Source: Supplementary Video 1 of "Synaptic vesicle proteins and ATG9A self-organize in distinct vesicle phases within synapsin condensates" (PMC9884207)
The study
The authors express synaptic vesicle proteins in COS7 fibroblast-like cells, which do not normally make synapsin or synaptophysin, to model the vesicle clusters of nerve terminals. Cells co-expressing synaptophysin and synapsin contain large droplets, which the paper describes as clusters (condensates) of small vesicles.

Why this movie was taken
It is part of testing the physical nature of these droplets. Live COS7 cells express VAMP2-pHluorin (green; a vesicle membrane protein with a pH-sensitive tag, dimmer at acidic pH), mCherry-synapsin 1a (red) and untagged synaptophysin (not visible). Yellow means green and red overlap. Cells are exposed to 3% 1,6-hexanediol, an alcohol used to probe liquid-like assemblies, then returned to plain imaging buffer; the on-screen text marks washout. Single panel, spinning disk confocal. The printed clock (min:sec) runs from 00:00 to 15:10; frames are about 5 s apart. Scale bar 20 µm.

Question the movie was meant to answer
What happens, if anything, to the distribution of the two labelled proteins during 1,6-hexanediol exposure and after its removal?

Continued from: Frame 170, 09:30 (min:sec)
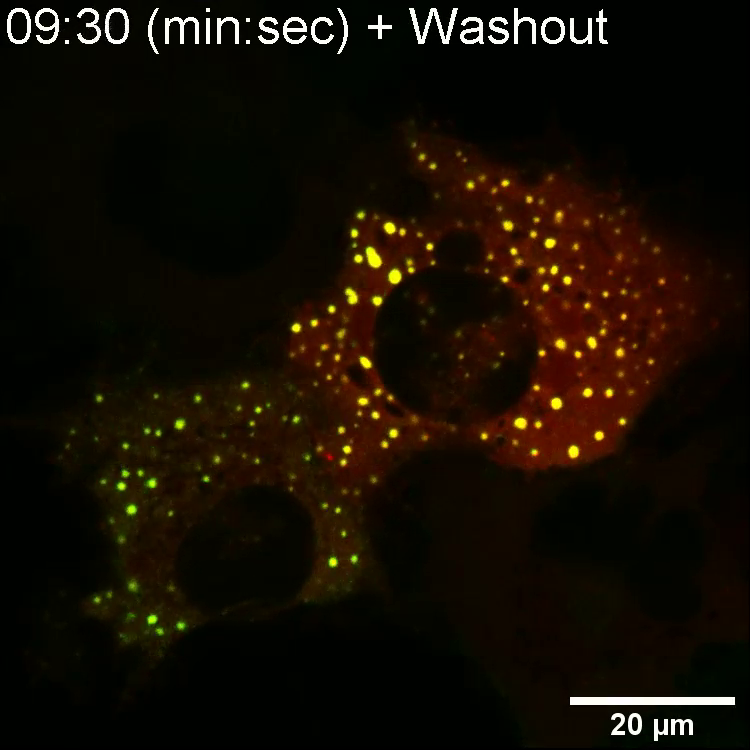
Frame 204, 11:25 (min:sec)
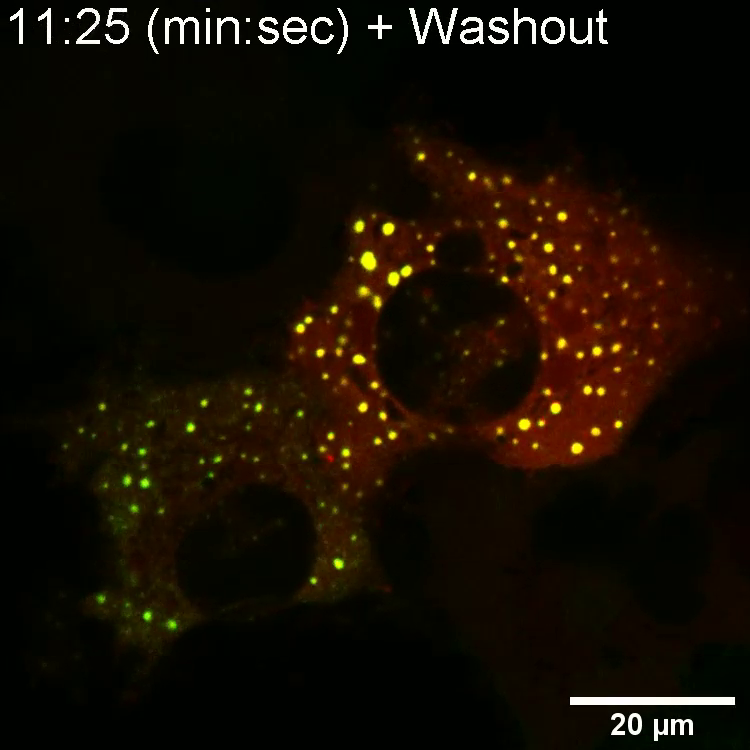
The upper cell's droplets go on fusing, and the waisted body left unresolved in the vesicle-rich pocket now behaves like a liquid. It is a compact oval by 09:40, joins a small neighbour at about 10:10, is drawn out again at 10:30 and nearly round by 10:50, its outline larger by about the neighbour's area. Simple adhesion should have left a lasting waist, so vesicles inside probably rearrange while synapsin's weak contacts keep re-forming. Rounding over about 40 seconds, compared with about five for some smaller droplets earlier, fits the longer time larger bodies need.

At the pocket's tip, two small droplets touch by 10:50 and have become one slightly oval droplet by 11:05. Yet two droplets beside the nucleus stay close together for over a minute without merging; a thin gap or different depths may separate them.

Across the broad cytoplasm, droplets become somewhat fewer and dispersed synapsin barely changes, suggesting slow coarsening beside a persistent soluble pool. The lower cell's clusters also become sparser and keep their slightly higher share of VAMP2, though focus could hide some.

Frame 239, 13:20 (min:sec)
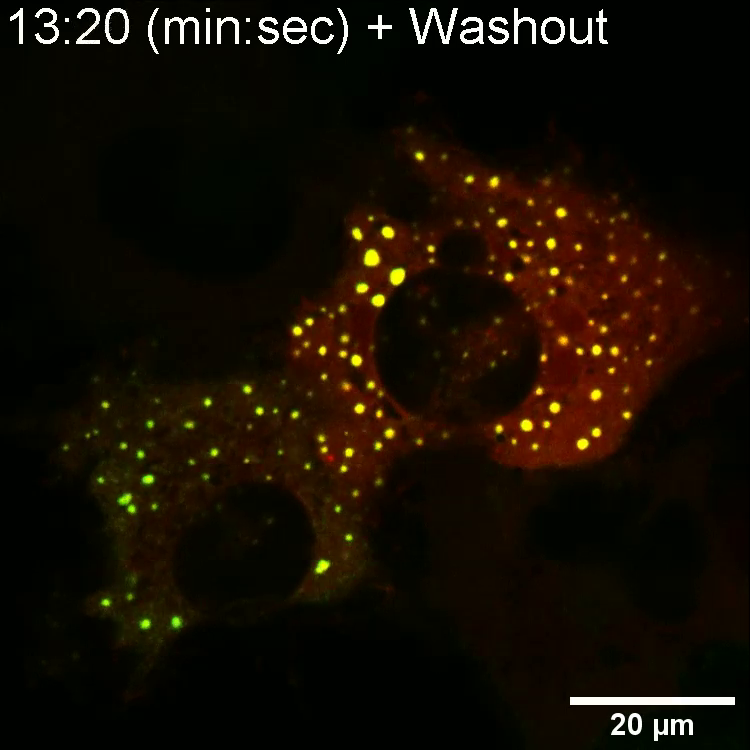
The upper cell's vesicle droplets keep growing by fusion, and the close pair beside the nucleus now merges, so its earlier delay reflected a gap or slow approach, not an inability to fuse. The two join into an elongated body by 12:05, are still teardrop-shaped at 12:25 and are one compact, slightly oval droplet by 12:45, as expected if vesicles rearrange while synapsin's weak contacts re-form. Another pair near the lower margin has become one droplet by 11:45. In the top lobe, two neighbours draw together at 12:05, stretch into one body at 12:20 and are round by 12:40; this smaller droplet finishes sooner.

The lower cell's clusters now also look fluid. Two beside its nucleus approach, touch by about 12:45 and form a single, still uneven body by 13:20. At the cell's outer side, another turns ring-like and then into a bent rod between about 12:45 and 13:10, perhaps by wrapping around something free of vesicles. Modest synapsin therefore seems enough for cohesion, though full rounding is not yet visible.

Dispersed synapsin changes little, and droplets that meet no neighbour mostly persist, suggesting that encounters set the pace.

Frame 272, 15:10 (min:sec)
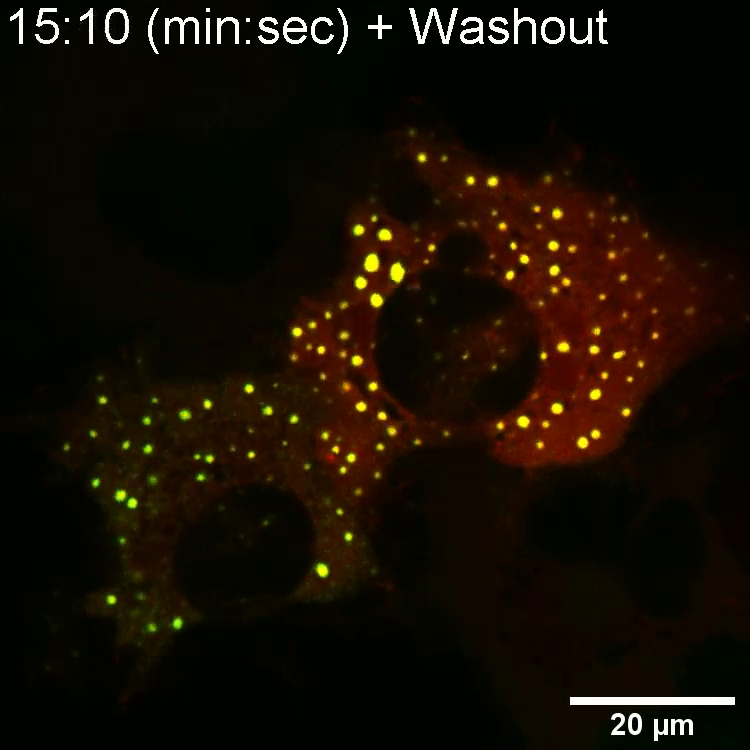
The droplet population changes more slowly now, but fusion continues. The lower cell's uneven body beside its nucleus becomes nearly round over about a minute, completing the join-and-round sequence and strengthening the case that its clusters are fluid too. In the upper cell, between the smooth synapsin-containing bodies, two droplets touch at 13:50, form an oval at 14:05 and are compact by 14:15, and a smaller pair nearby merges by 13:55. Not every contact ends this way: two lower-cell droplets sit side by side without fusing, and the large droplets in the upper cell's pocket jostle and stay separate, some slightly oval. A few lower-cell clusters dim, more probably by leaving focus than by dissolving.

Ten minutes after washout, synapsin and VAMP2 share compact droplets again, but in new places. They are more than twice as numerous as at the start, and the largest is about 2 µm across instead of 4.5 µm. Hexanediol's effect is therefore reversible, as expected of vesicles held by weak, exchangeable contacts, but recovery is not complete: more VAMP2 and synapsin remain dispersed than before the drug, although a small change in focus or cell thickness could contribute. Hexanediol can also affect other cell structures.

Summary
Synaptophysin and synapsin give these two fibroblasts a simplified nerve-terminal vesicle store: synapsin's many weak contacts probably hold small VAMP2-carrying vesicles in dense but mobile droplets. At 00:00–00:05 both proteins share compact droplets, beside a soluble synapsin pool. Hexanediol arrives by 00:10, and synapsin leaves first, raising the soluble pool at once. VAMP2 then spreads into haze, and by 01:00 nearly all clusters have dissolved, the largest last. From 01:00 to 05:10 VAMP2 mixes slowly, lingering in pockets beside the nuclei, with little loss of total signal, and no clusters clearly re-form.

At washout (05:15), about thirty puncta, most double-labelled, appear in the upper cell's vesicle-rich pocket, then many more across its cytoplasm; the synapsin-poorer lower cell lags. Assembly is largely complete by about 09:00. From then on droplets become about a quarter fewer while their summed volume, judged from their size, stays nearly level, as coarsening by joining and rounding predicts. Rounding takes from seconds to about 40 seconds or more. By 15:10 the droplets are more numerous than at the start, the largest about half its original diameter, and fusion is slower but continues.

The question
During hexanediol both proteins disperse from their shared clusters into the cytoplasm: synapsin becomes nearly uniform and VAMP2 becomes an uneven haze (00:10–01:00, persisting to 05:10). After removal they start to condense together within one frame interval (05:15) and coarsen into round droplets at new sites (06:10–15:10). For these two cells the movie answers clearly that the redistribution is rapid and reversible, though more of both proteins stays dispersed at the end than before the drug. It answers only partly why. Dissolution and repeated fusion support liquid-like clusters. Earlier work on such droplets also found reversible dispersal by 3% 1,6-hexanediol and weaker effects of less hydrophobic alcohols, while tracing the synapsin–synaptophysin contact mainly to charge [PMC7801664]. This movie itself shows no control, hexanediol has other effects, such as impairing kinases and phosphatases in vitro [PMC7948595], synaptophysin is unlabelled, and confocal imaging cannot show that VAMP2 sits in intact small vesicles throughout.

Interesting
1. Synapsin leaves before VAMP2 (00:10–00:15). Its contacts may be the drug-sensitive glue, with freed vesicles diffusing more slowly. I am fairly sure of the order, less of the cause. Faster two-channel imaging with a pH-insensitive VAMP2 tag, followed by electron microscopy, would test it.

2. The synapsin-poorer cell re-forms clusters later, and they hold about three quarters to four fifths of the synapsin-to-VAMP2 proportion seen across the other cell's broad cytoplasm (05:40–15:10). A synapsin-rich arm beside it, probably part of the upper cell, keeps the faster schedule. Synapsin supply may therefore set assembly speed more than composition. Confidence is moderate: this is one cell of each kind, and VAMP2 or synaptophysin levels may differ too. Titrating synapsin across many cells and measuring the lag and composition would test this.

3. Smooth bodies beside the upper nucleus exclude VAMP2 throughout, but their synapsin jumps by nearly half when clusters dissolve (00:10) and drops by about 15% at washout (05:15). They seem to be pockets that soluble synapsin enters and vesicles do not, and so a built-in gauge of the free synapsin pool. Their exclusion of VAMP2 is clear; their identity is unknown, and a focus shift may add to the drop at washout. Soluble fluorescent protein, organelle markers and correlative electron microscopy could identify them.

